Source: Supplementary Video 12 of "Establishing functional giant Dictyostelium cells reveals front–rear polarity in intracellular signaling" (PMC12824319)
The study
The authors enlarge cells of the social amoeba Dictyostelium discoideum by partly blocking cytokinesis, which gives multinucleated giant cells, and use fluorescent probes to ask how cAMP and calcium signals are arranged in space and time inside single cells. Starved cells of this species signal to each other with cAMP.

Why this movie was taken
Normal-sized cells are too small to resolve calcium within the cell. Wild-type AX2 cells expressing the calcium sensor GCaMP6s (brighter when cytosolic calcium rises) were grown for 6 days in shaking culture with 10 µM blebbistatin, a myosin II inhibitor, then starved in buffer without it. Spinning-disk confocal, 40× objective, one frame every 5 s; printed clock 0 to 495 s. Left: GCaMP6s signal of one giant cell in false colour (no colour key in the frames). Right: outlines of the same cell, accumulating over time, apparently coloured from purple/blue (early) to red (late). The scale bar is unlabelled; it is 20 µm in the matching figure.

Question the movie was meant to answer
Does the calcium signal change over time within a single giant cell, and if so, when and where, and how does this relate to the cell's movement?

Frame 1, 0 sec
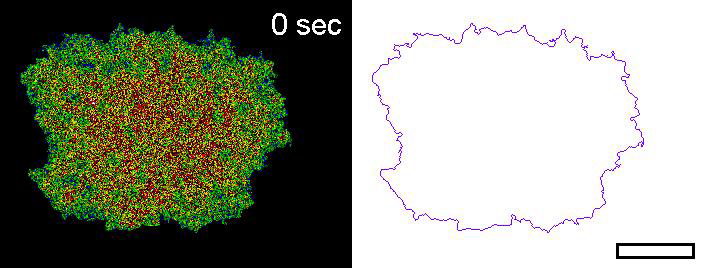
This is a single giant Dictyostelium cell, about 70 by 50 µm if the bar is 20 µm. Blebbistatin blocked myosin II, so nuclei kept dividing while cytokinesis often failed, leaving many nuclei in one shared cytoplasm. In normal starved cells, cAMP binds surface receptors that, through G proteins, drive actin-based movement and adenylyl cyclase; the cell then makes and secretes more cAMP, relaying the signal in pulses minutes apart. From other work, cAMP also raises cytosolic calcium briefly, with entry from outside and release from stores both implicated and the channel-like protein IplA required. Pumps then clear it. In a cell this wide, GCaMP6s can show whether calcium rises everywhere at once or starts in one place and spreads, and the outlines show whether movement follows.

At present the cell is probably near its resting calcium level, though one frame without a colour key cannot establish a baseline. GCaMP6s shows no localized hot zone or front, only a gradual decline from the interior to the margin, which may reflect thinner cytoplasm at the edge rather than lower calcium. The pixel-scale speckle is mostly noise. Small, irregular projections occur around most of the perimeter, so the cell has no obvious single front, and its direction of travel cannot yet be judged.

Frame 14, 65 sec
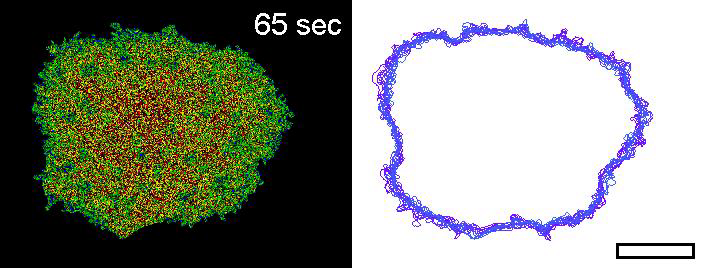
The cell stays in a quiet state, with calcium at a steady level and an active edge that takes it nowhere. Over 65 s, GCaMP6s shows no rise, hot spot or travelling front beyond frame-to-frame flicker, which strengthens the reading of a resting baseline. Steady calcium suggests that entry and store release are balanced by pumping, and that no cAMP pulse strong enough to trigger a visible calcium response has arrived.

The edge meanwhile keeps extending and withdrawing small projections within seconds. The successive outlines stack into a band only a few micrometres wide, with slight withdrawal at one corner and slight filling-out at the opposite end, but no sustained advance. Probably many short-lived patches of actin assembly compete around the perimeter and none wins, as expected without a directional cue. This edge activity therefore proceeds without a detectable calcium rise, though GCaMP6s could miss very small or brief local signals between 5 s frames.

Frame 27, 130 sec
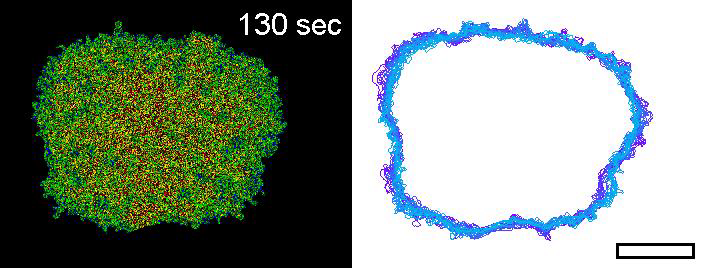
The cell is still quiet. GCaMP6s reports no localized rise or spreading front through 130 s, but the interior dims steadily from about 70 s, by more than frame-to-frame flicker. Bleaching, flattening or a slight fall in resting calcium could each do this. Two minutes of silence does not mean the cell cannot respond, because cAMP pulses in starved populations are typically several minutes apart.

The edge is slowly rounding the cell rather than moving it. The pointed end has drawn back about 2 µm, the nearby indentation has partly filled, and corners on the opposite side have retreated, so the outlines still stay in a narrow band. Scattered actin-driven protrusions probably fill the hollows while cortical tension pulls in the corners; myosin II may contribute now that blebbistatin has been removed, but neither is labelled here. This reshaping, like the earlier edge activity, needs no calcium rise that GCaMP6s can detect.

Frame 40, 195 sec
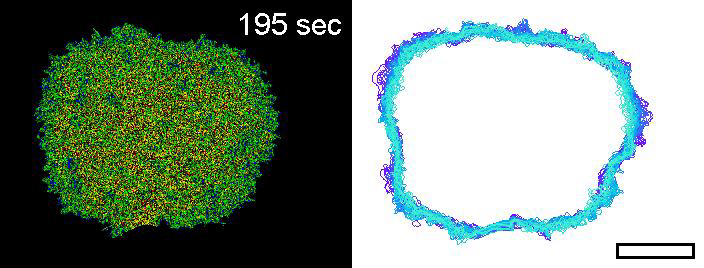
The cell is still in its quiet phase, with no calcium rise or spreading front up to 195 s. The interior GCaMP6s signal keeps declining gradually, leaving the cell more even from centre to margin. Bleaching, cell flattening or a slight fall in resting calcium could each cause it, and a single-wavelength sensor cannot separate them. A slightly brighter patch beside the concave stretch of edge is not growing or spreading, so I would not call it a calcium signal; thicker cytoplasm there is likely enough.

Rounding continues modestly: the newest outlines lie slightly inside the old corners, and the pointed side has crept in another 1-2 µm, while short projections come and go elsewhere without net travel. The concave stretch stays smooth and nearly fixed, so protrusion is locally suppressed there, perhaps because the cortex is under tension or anchored to the substrate at its ends.

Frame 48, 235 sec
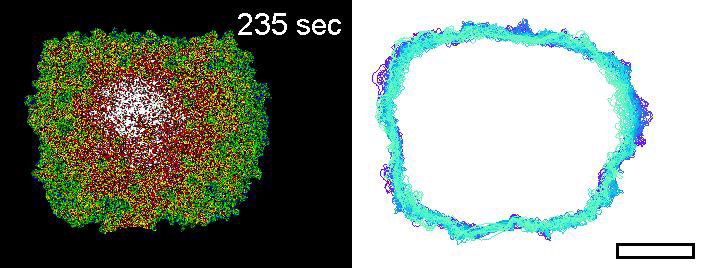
The quiet phase ends: cytosolic calcium rises abruptly, starting inside the cell rather than at its rim. GCaMP6s stays near baseline through 220 s, brightens faintly in the interior by 230 s, and by 235 s has a strong peak nearly 20 µm wide. The peak lies off centre and fades outward through a broad halo, with the margin barely raised. This could be store release, perhaps amplified by calcium itself, or entry across the upper or lower membrane, since one optical plane cannot separate them. Thicker cytoplasm may exaggerate the central signal but does not explain so fast a rise.

The edge changed first. From about 210 s, larger lobes pushed out on the side nearer the later peak, while the opposite side drew back, a shift of only a few micrometres. Calcium therefore did not start this movement, at least at detectable levels. An arriving cAMP pulse could drive both, actin first, but cAMP is not imaged here.

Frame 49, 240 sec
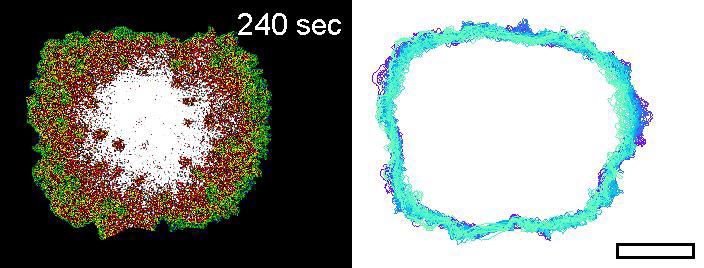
The calcium rise is still growing and spreading, and it now fills most of the interior. In 5 s the zone of strong GCaMP6s signal widens from just under 20 µm to roughly 30-35 µm. It spreads unevenly, moving about 7 µm on the side where it began but about 14 µm across the middle toward the opposite side, an apparent 2-3 µm/s. Because the display is saturated there, a general rise would also enlarge this zone, so that speed is not a clean wave velocity. Diffusion alone would dilute the first peak; here signal increases over a larger area, so calcium is still being added, probably by regenerative store release or continued entry.

The margin brightens but lags on all sides, from less calcium or thinner cytoplasm. Several dim islands about 3 µm across now stand out; they are probably nuclei or vacuoles with little sensor or calcium. The edge shows no new direction, but its spikes and ruffles are giving way to broad, smooth lobes, so fine protrusion appears to quiet as calcium rises.

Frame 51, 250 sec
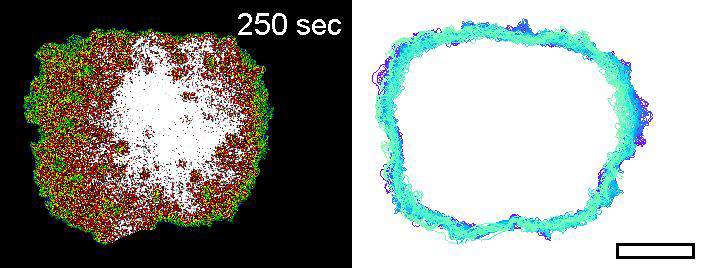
Cytosolic calcium now behaves as a travelling wave, with recovery starting behind it. By 245 s strong GCaMP6s signal reaches farther into the half away from the origin and touches the margin in places, including the concave stretch. By 250 s its boundary on the origin side has pulled back about 5-9 µm, while the far side stays high. A uniform rise and fall would not shift the signal this way, which strengthens the case for real propagation. Probably pumps are clearing calcium and release or entry is shutting off where the rise began, while areas reached later are still near their peak. The outermost strip next to the origin brightens only moderately, so this wave has not fired the whole cell.

The dim islands mostly hold position as signal rises and falls around them, so they are stable structures, plausibly nuclei, rather than calcium fluctuations.

The cell is now at its widest since the movie began, about 8% larger than at 210 s, because the origin side has advanced about 2.5 µm and the far margin has paused its slow creep inward. Brighter signal can push the detected edge out by up to about half a micrometre, but the advance began before the calcium rise, so calcium did not start it.

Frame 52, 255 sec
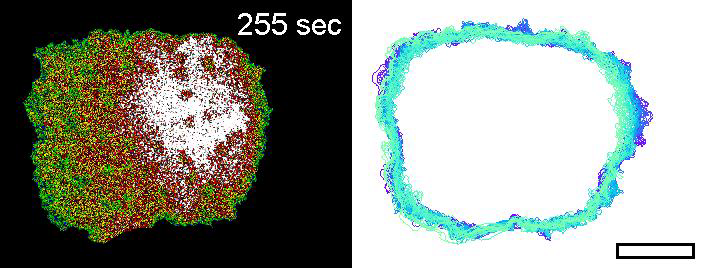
The calcium wave is now mostly recovering, with its last strong activity in the half of the cell away from the origin. Over 5 s the strong GCaMP6s zone's trailing boundary moves another 5-8 µm across the cell, and its lower part withdraws from near the concave stretch. A patch near the far margin still brightens, and the zone edges 1-2 µm that way. Calcium is therefore still being added there while removal dominates elsewhere, so the rear of the wave now outpaces its front.

The origin region stayed strongly elevated for only about 15 s. Pumps into stores and across the plasma membrane are probably clearing calcium as its source shuts off; buffers and sensor kinetics also shape the apparent decay. The far side lags because it was reached later, although local differences in clearance could contribute.

The dim islands keep their positions while the surrounding signal falls. The outline scarcely changes, so the cell shows no new movement tied to the wave.

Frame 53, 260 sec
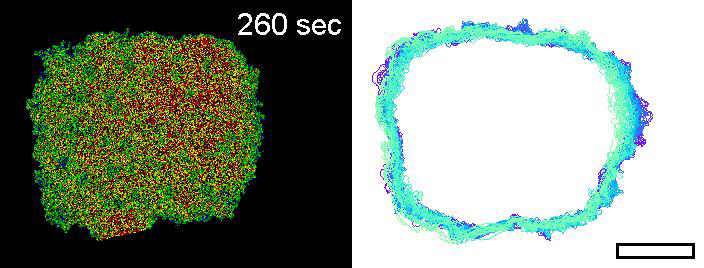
Cytosolic calcium falls steeply in the part of the cell the wave reached last, ending the strong phase about 30 s after the first faint rise. At 255 s GCaMP6s still marked a 25-30 µm zone of high calcium; by 260 s that zone is gone. It did not keep moving toward the far margin but faded in place across its width, so pumping and buffering probably outpaced supply throughout it at nearly the same time. Display saturation makes the drop look more abrupt than it was.

Recovery is not quite even. The half away from the origin stays slightly brighter, as expected if it peaked later, and a small patch persists in the lobe beside the concave stretch, from lingering calcium or thicker cytoplasm. The dim islands nearly blend in, because the cytosol around them has fallen toward their level.

The cell begins to pull in as calcium falls. The far margin retreats about 1 µm in 5 s, many times faster than its earlier creep, and other parts of the edge draw in slightly too, cutting the footprint by about 4%. Fading signal could exaggerate one such step, but a switch from spreading to contraction would fit cortical tension rising, or actin protrusion stopping, just after the calcium peak.

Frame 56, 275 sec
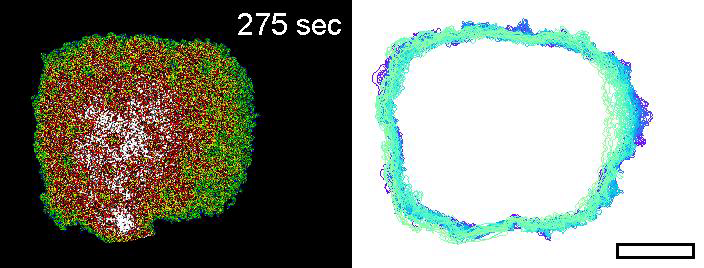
The cell fires a second calcium rise about 40 s after the first, again in the half where the first began, though centred 8-9 µm nearer the concave side. GCaMP6s falls to a nearly even, low level across most of the cell by 265 s, brightens faintly in that half by 270 s, and by 275 s marks a strong zone about 25 µm across, while the far half stays low. The region that recovered first is thus the first to respond again, as expected if release sites need time to recover and stores to refill. In early aggregation, cAMP-driven calcium oscillations have a period of about 5 min (PMC9300675), so an internal calcium oscillation, perhaps sustained by one cAMP stimulus, seems likelier than a new pulse.

The lobe beside the concave stretch stayed raised throughout and now holds a separate focus about 5 µm wide. It began brightening by about 265 s, while the rest of the cell was still falling, so a second local source is plausible.

Between the two rises the cell contracts: its footprint shrinks by about 6% from 260 to 270 s, the far margin drawing in about 1.5 µm and the near margin about 1 µm. The edge stays much smoother than before the first wave although calcium has fallen, so the loss of ruffles is not just a brightness effect. As the second rise begins, the contraction slows.

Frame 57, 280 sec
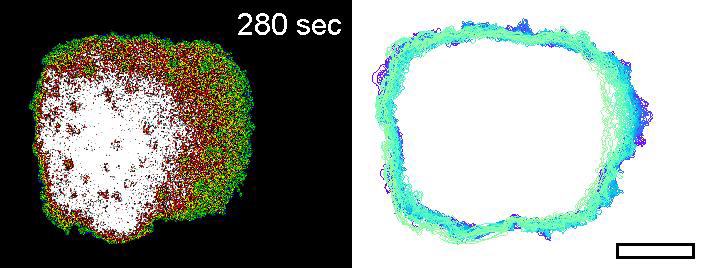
The second calcium rise strengthens and fills the half of the cell where it began, while the far half stays low. In 5 s, GCaMP6s changes from a patchy elevation to a continuous strong zone roughly 33 by 42 µm. It gains about 10-12 µm toward the near margin and merges with the focus in the lobe, so the two foci now form one calcium domain, probably through regenerative release or entry between them. The strip beside the near margin, which stayed only moderately raised in the first wave, now begins to fire strongly.

The boundary facing the far half advances only 4-7 µm, about half as far as the one facing the near margin, whereas the first wave gained about 14 µm across the middle in the 5 s after its strong peak appeared. That asymmetry supports the idea that cytoplasm excited later is still partly refractory, though display saturation hides gradients inside the zone.

More than a dozen dim islands, about 2-4 µm wide, stand out again; their number and size fit nuclei, but vacuoles remain possible. The outline barely changes and the earlier contraction has slowed, so this surge triggers no immediate pulling in.

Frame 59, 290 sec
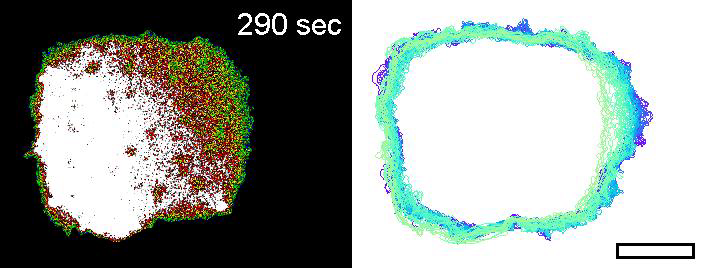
The second calcium rise now enters the far half, but only along the side with the concave stretch; the opposite far quadrant stays low. Through 285 s GCaMP6s intensifies mainly in the half where it began, out to the near margin, which the first wave had not fired strongly. By 290 s an elevation has spread about 10 µm past the concave stretch, and a separate hot spot about 3 µm wide lights the far corner, so a local source at the margin probably joins the spreading wave. That corner never reached the strong level in the first wave, so it may have been less refractory than its neighbours, though local differences in excitability could also explain it.

Meanwhile the centre, on the side away from the concave stretch, already slips back 4-5 µm from its 285 s extent. Addition and clearance therefore coexist in different regions. The dim islands nearly vanish in the hottest half, either because calcium-bound sensor fills them, as nuclei might allow, or because bright surrounding cytosol swamps them.

The near margin puts out one thin projection of 2-3 µm and otherwise gains about 1 µm at most. The far margin moves less than 1 µm between 275 and 290 s, after about 2 µm in the previous 15 s, so the cell again nearly stops shrinking while calcium is rising.

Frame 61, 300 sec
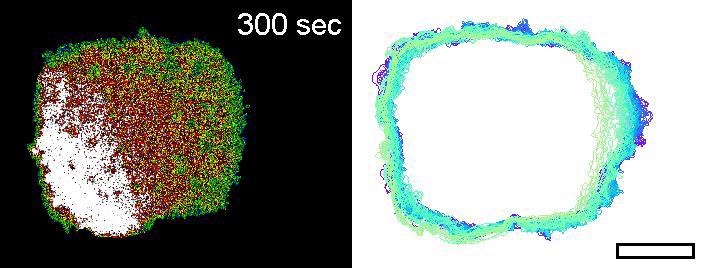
The second calcium rise is now ending without having filled the cell. By 295 s GCaMP6s loses the brief far-corner hot spot and most of the strong signal along the far part of the concave stretch; by 300 s strong signal remains only beside the near margin and in the lobe. The upper far quadrant never reached the strong level. Across the cell, zones that left the first wave early mostly fired again, while those that left it last mostly did not, which fits incomplete recovery, though weaker local excitability remains possible.

This time clearance runs toward the near margin, opposite to the first recovery. It does not simply follow the order of excitation: the far corner lit last and fell first, whereas the lobe lit early and is still high. Removal must therefore differ between places, or release or entry must last longer near the lobe. Dim islands reappear in the strong zone, so bright surrounding cytosol probably masked them.

The far margin resumes its retreat as calcium falls, drawing back nearly 2 µm in 10 s and bringing its total to roughly 10 µm, with no matching near-side advance. A slow creep inward preceded the calcium rises, but most of the retreat so far has come since the first one faded.

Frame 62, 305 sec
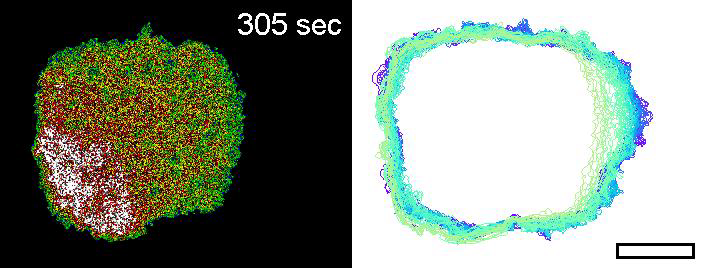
The second calcium rise is collapsing, and the lobe beside the concave stretch, with the adjoining near margin, is the last region to recover. In 5 s the strong GCaMP6s zone shrinks from about 28 by 43 µm to a broken area of roughly 23 by 27 µm. It withdraws about 15 µm along the near margin, while inside the lobe it fades largely in place. The rest of the cell falls too, so removal now exceeds supply throughout, about 35 s after this rise began, a duration similar to the first.

The upper near margin brightened late and has now recovered, while the lobe brightened early and has not. Longer release or entry, or slower pumping, in the lobe would explain this. The lobe also lingered after the first wave, so this is probably a persistent local property, although thicker cytoplasm could contribute.

The cell keeps shrinking as calcium drops: the far margin draws in a little under 1 µm and the near margin slightly less, a further loss of 2-3% of the footprint. As after the first rise, pulling in accompanies the fall of calcium rather than its rise.

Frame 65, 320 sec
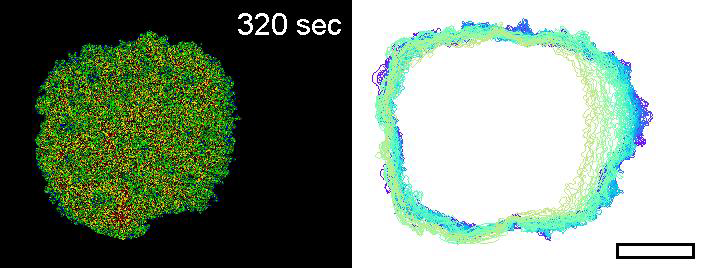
The cell returns to low, nearly even calcium, completing recovery from the second rise, except in the lobe beside the concave stretch. Most of the strong GCaMP6s zone had already gone by 305 s; the remainder, in the lobe and lower near margin, vanishes in place by 310 s, leaving a weaker elevation there that fades by 315-320 s. This fits pumping and buffering after supply has shut off, rather than a zone moving away. A faint focus about 5 µm wide remains in the lobe, strengthening the case for slower clearance or continued release or entry there.

About 50 s have passed since the second rise began, yet no third has started. The earlier 40 s interval is therefore not a fixed oscillation period.

The cell contracts on several sides as calcium settles, losing about 9% of its footprint in 15 s: the far margin retreats about 2 µm, and the near margin and its upper corner draw in about 1 µm or more. The lobe's corner alone pushes out, by about 2 µm at 310 s, then gives back part of it. The calcium focus lies several micrometres inside that bump, so a causal link is unproven.

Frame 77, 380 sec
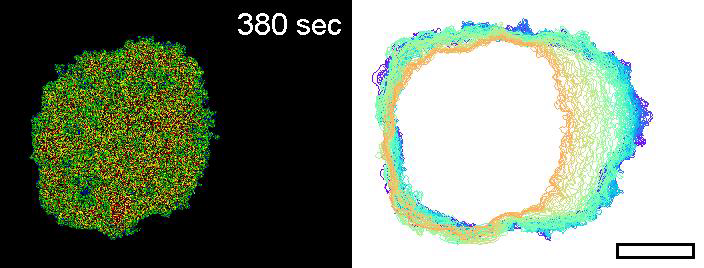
The cell keeps pulling in its far side during a minute with no third calcium wave, so this retraction does not need a concurrent global calcium rise. The far margin retreats about 6 µm between 320 and 380 s, at about 0.12 µm/s until 360 s and about half that afterwards. The upper near corner draws in 2-4 µm, and the rest of the near margin barely moves. The footprint shrinks until about 360 s and then holds. The cell is therefore contracting more than crawling. Recovering myosin II contractility and loss of adhesion could drive this. Short spikes left on the far edge by 370-380 s may be retraction fibres where adhesion persists, though new protrusions are possible.

GCaMP6s stays low, but the interior brightens slightly and broadly from about 340 s. Cytoplasm thickening as the cell contracts or a slow calcium rise could explain it. The first is not a close fit in time, because the signal was flat while the footprint shrank fastest and is still rising after shrinkage stops.

The lobe's focus waxes and wanes but persists, which favours continued local entry or release, or thicker cytoplasm, over slow clearance alone. It does not go with steady outward growth: the lobe's edge withdrew about 3 µm by 360 s, then partly re-extended.

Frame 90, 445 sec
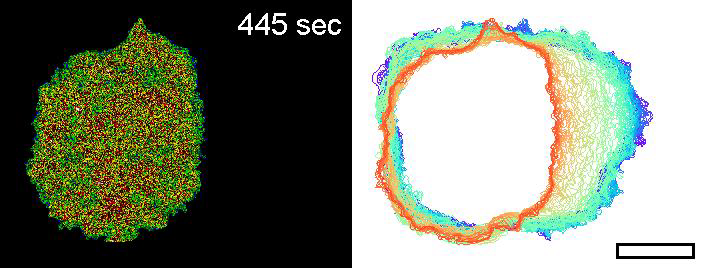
The cell's far-side retreat stops, and its edge activity shifts to local protrusion, still without a third calcium wave. The far margin draws in only about 2 µm over 65 s, nearly all of it before 410 s, and becomes straighter. Contraction may be easing, or adhesion may now hold this edge. Meanwhile a pointed projection emerges from the upper margin around 400 s and extends about 5 µm by 445 s, while the lower near margin advances about 2 µm and the notch beside the lobe partly fills. Local actin assembly is the likely driver, but no single front forms, and the rim stays smoother than before the calcium waves.

GCaMP6s shows no hot spot in the new projection, so its growth needs no detectable local calcium rise. The interior continues to brighten slowly, although the footprint is steady or slightly growing, so thickening by contraction alone does not explain it. A gradual calcium rise, cytoplasm moving into the focal plane or a focus change remain possible. The lobe focus persists.

One distinct dim island near the lobe, clearest at 390-395 s, fades by about 410 s. It could be a discharging contractile vacuole or a structure leaving the focal plane, so not every dim island need be a nucleus.

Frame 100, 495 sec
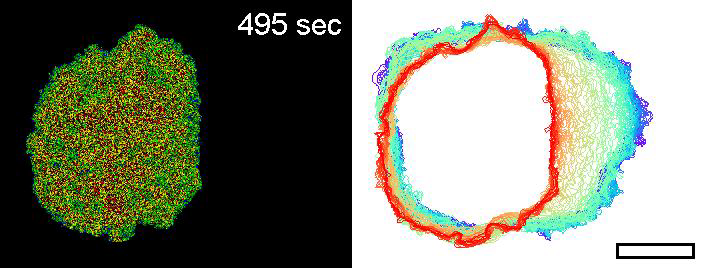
The cell ends the movie with low calcium and an almost stationary far margin, while the edge remodels locally. No third wave appears up to 495 s, about 175 s after the second recovered, so the two rises look like a brief burst rather than a sustained oscillation. The interior's slow GCaMP6s brightening stops at about 450-460 s and slightly reverses, at a level close to that at the start of the movie. It peaks about 90 s after the footprint stopped shrinking, which argues against contraction-driven thickening as its only cause; slow recovery of resting calcium after the burst or a focus change could contribute. The lobe focus remains, though weaker by 495 s.

The upper projection blunts: its tip draws back about 2 µm while its far-side shoulder fills out by 1-2 µm. Short protrusions continue around the rim, probably from local actin assembly, and still no single front forms.

Overall, calcium rose locally and spread through this cell twice. The far side had crept in slowly before the first wave, but most of its roughly 20 µm retreat came after that wave faded, pausing while the second rise grew. Calcium, or a shared upstream signal such as cAMP, may have promoted that contraction, though one cell's timing cannot prove it.

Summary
This giant cell kept a ruffled, actively remodelling edge while cytosolic calcium stayed low, then fired two calcium rises. GCaMP6s was quiet until about 225 s. The first rise began in the interior at 230-235 s, crossed into the far half by 245-250 s and faded by 260 s, leaving the near margin only moderately raised. The second appeared at 270-275 s in the half where the first began, joined a separate focus in the lobe, filled that half out to its margin and was largely over by 310-320 s. Regenerative release or entry probably spread each rise, and pumping probably ended it. A stimulus from cAMP is plausible but was not imaged. Other giant cells in this study's population recording fire in shared bursts about 8 min apart, some as pairs about 25 s apart, so a paired response to one stimulus is likely and the absence of a third wave is not surprising.

The far margin crept in by only about 3 µm (5 µm at its tip) before 235 s, while the near margin advanced about 2.5 µm from 215 to 250 s. From 255 s the far margin retreated about 0.12 µm/s on average, paused while the second rise grew (275-290 s), and stopped by about 410 s, after roughly 20 µm. The opposite margin barely advanced, so the cell contracted more than it crawled.

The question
The movie clearly shows that calcium changes in time and place within one cell. Frames at 235-255 s show an off-centre start, spread across the cell and recovery behind it. Frames at 275-305 s show a second rise with a different route and a late-recovering lobe.

It answers the link to movement only partly, but there is a pattern. The edge began to spread about 15 s before the first rise, so calcium did not start that movement at detectable levels. During the first rise the ruffles gave way to a smooth rim, which largely persisted. The cell was widest near the calcium peak, and contraction accelerated when calcium fell (255-270 s and from 290 s). Changing brightness could shift the outline by about half a micrometre, less than the changes in the first cycle but comparable with the near-side ones in the second. Contraction continued to about 360 s with calcium low, and the second rise was strongest away from the retreating margin, which argues against simple local control. Calcium could trigger a delayed contraction, or cAMP could drive both. One cell, without a cAMP probe or perturbation, cannot establish cause.

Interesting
1. The second rise largely spared zones the first wave had left last. Of the cytoplasm last strong at 245 s, about 95% fired strongly again; at 250 s, about 75%; at 255 s, about a third. Partial refractoriness could explain this (moderate confidence), as could lower local excitability or a source nearer the early zone. Paired cAMP pulses at varied intervals in wild-type cells would test it, with *iplA*-null cells, which show no calcium rise to cAMP (PMC9300675), as a negative control.

2. The lobe beside the concave stretch fired separately at 275 s, recovered last and kept a faint focus for minutes. It may hold a persistent source or clear calcium slowly. The separate focus is well supported; its mechanism is uncertain, and thickness could contribute to the lasting signal, since the area beside the concave stretch was slightly bright before any wave. A calcium-insensitive reference fluorophore, store markers and removal of external calcium would help.

3. The cell's projected area fell by roughly a third, mostly from one side and mostly between 255 and 360 s. Recovering myosin II contractility or lost adhesion could drive this (low to moderate confidence). The interior brightened slowly only from about 340 s and continued for some 90 s after the area stopped falling, so thickening does not fully account for it. Another giant cell in this study (Supplementary Video 13) also fired two rises about 30 s apart and began to shrink as the first faded, judged from its second, non-calcium channel. Imaging labelled myosin II, adhesion and cell volume, and blocking calcium rises, would separate these causes.

